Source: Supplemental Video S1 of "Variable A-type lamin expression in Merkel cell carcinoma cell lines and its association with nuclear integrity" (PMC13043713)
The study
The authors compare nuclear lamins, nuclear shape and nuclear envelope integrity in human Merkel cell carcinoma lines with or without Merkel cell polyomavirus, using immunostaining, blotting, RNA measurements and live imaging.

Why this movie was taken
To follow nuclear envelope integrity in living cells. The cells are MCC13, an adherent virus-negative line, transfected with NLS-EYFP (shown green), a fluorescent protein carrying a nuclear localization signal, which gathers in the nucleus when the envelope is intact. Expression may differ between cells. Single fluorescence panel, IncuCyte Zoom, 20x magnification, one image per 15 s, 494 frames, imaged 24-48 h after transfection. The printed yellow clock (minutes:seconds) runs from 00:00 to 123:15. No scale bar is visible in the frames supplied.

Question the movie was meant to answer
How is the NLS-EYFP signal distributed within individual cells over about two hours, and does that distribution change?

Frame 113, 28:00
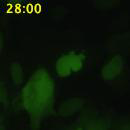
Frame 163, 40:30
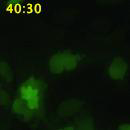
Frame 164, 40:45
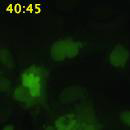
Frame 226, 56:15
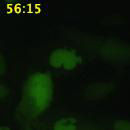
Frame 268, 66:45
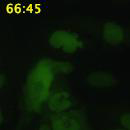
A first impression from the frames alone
One cell loses and rebuilds its nuclear compartment four times in two hours. Frames show NLS-EYFP leaving the nucleus at about 22:30, 50:30 and 61:00, and partly at 103:00, with a lobed nucleus returning each time. The sealed intervals vary widely (from about a minute of full filling before the third loss to about 30 min before the fourth), so repair neither clearly hardens nor steadily wears out the envelope. Transient rupture and repair are known in other cancer cells. Four cycles in one adherent cell within two hours is a high local rate, and whether one weak site reopens is a guess.

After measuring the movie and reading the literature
Cancer cell nuclei leak and refill repeatedly
In one film, a cultured skin-cancer cell spills a nuclear marker protein into its cell body within seconds and gathers it back, at least in part, over minutes, four times in two hours; two of three tracked neighbours also show repeated drops, which is the behaviour the paper itself reports.

What these films cannot test comes first: there is no DNA, lamin, BAF or cGAS marker, so breach and repair are inferred from one reporter.

The central cell loses its nuclear reporter in 4 of 4 claimed events. The bright core falls from 131 to 79 over frames 90-92 (22:15-22:45), from 171 to 113 in one 15-second step at frame 203 (50:30), from 118 to 82 over frames 244-246 (60:45-61:15), and, partially, from 131 to 101 at frame 413 (103:00). No other steps in this trace pass six robust standard deviations. A lobed nucleus reappears each time. Half recovery was reached in 3 of 4, after about 15, 11 and 8 minutes; after the second loss only 37% had returned before the nucleus leaked again. The reader's count and times stand, but the refilling before the third loss was incomplete and longer than a minute.

Rupture and resealing is the best reading: the loss is too abrupt for regulated transport, and the cell does not visibly round or divide. Difference maps show the cytoplasm gaining signal. Against this, the summed bright-pixel signal falls by about 9-16% at each loss, and a rank-based cytoplasm measure does not rise consistently. Dilution into uncounted pixels may explain that, but conservation is not shown.

The cell is not alone: repeated drops occur in 2 of 3 other tracked nuclei. The notched one drops clearly at frames 59, 78 and 119, although its surrounding ring did not brighten at 78; frame 156 is below threshold. The right one drops at 142, 198, 292 and 478, with three less certain steps. The third, a faint oval, gave no step but is a weak, noisy control. Asynchrony argues against a focus artefact. Light dose or transfection as trigger is untested.

Repeated drops with recovery recur in 1 of 3 other films, S2. S3 and S4 each show one loss without return in the frames viewed, as the authors report.

This is the source paper's own result: numerous repetitive, reversible ruptures, five in one hour in Fig. 7, and differing restoration times in the S10 legend. The nearest other paper opened reports up to 15 ruptures per nucleus in 15 hours in lamin A/C-deficient fibroblasts; lamin B1-deficient neurons also cycle. What is left is the timing in one cell.

Fig. 7, labelled MCC13, matches file MOESM2, not this one, so this cell may be MCC26. The S10 picture that could settle it would not open, and Fig. 8 was not opened.

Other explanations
Mitosis or failed division: a diffuse phase of about 15 min would fit; against, four losses in 81 min with no rounding or daughters and a near-instant loss; no DNA marker; under 2%. Focus or stage artefact: the field jumps, slow declines occur and summed signal falls at losses; against, the abrupt drops are asynchronous between tracked cells, with a lobed outline lost and cytoplasm filled; about 2%. Regulated export or import failure: slow refilling fits; against, a third of core signal lost in one 15-s step; about 2%. Light or transfection stress as the trigger of real ruptures (compatible with the main reading): about 35%, a judgement, as no low-dose control exists. One weak site reopening: untestable here.

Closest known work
PMC13043713 (source, opened): same phenomenon, films and conclusion. Nearest other paper opened: PMC4962089, repeated ruptures by NLS reporter in Lmna-knockout fibroblasts, about two per tracked nucleus over 15 h, maximum 15, recovery half-time 54 +/- 44 min in two populations; it differs in cell type and has an H2B reference. PMC7529418 (opened, review): repeated rupture-repair in lamin B1-deficient neurons; cites De Vos 2011 and Vargas 2012. PMC12669966 (one find query, no match; abstract only). PMC3342953 (Vargas 2012): not openable. Left as new: only the event times in this cell and the count of neighbours; no new kind of behaviour.

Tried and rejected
Frame 411 as a fifth rupture (passing bright body). Global focus or duplicate frames as the cause. Conservation of total signal: not shown by the summed pixels. A trend in sealed interval or recovery: four events, one unfinished, is too few. Rupture site recurrence: not resolvable, and the frame-91 rim depends on a large registration shift. 'One exceptional cell': 2 of 3 tracked neighbours also drop repeatedly. S10 image: not available.

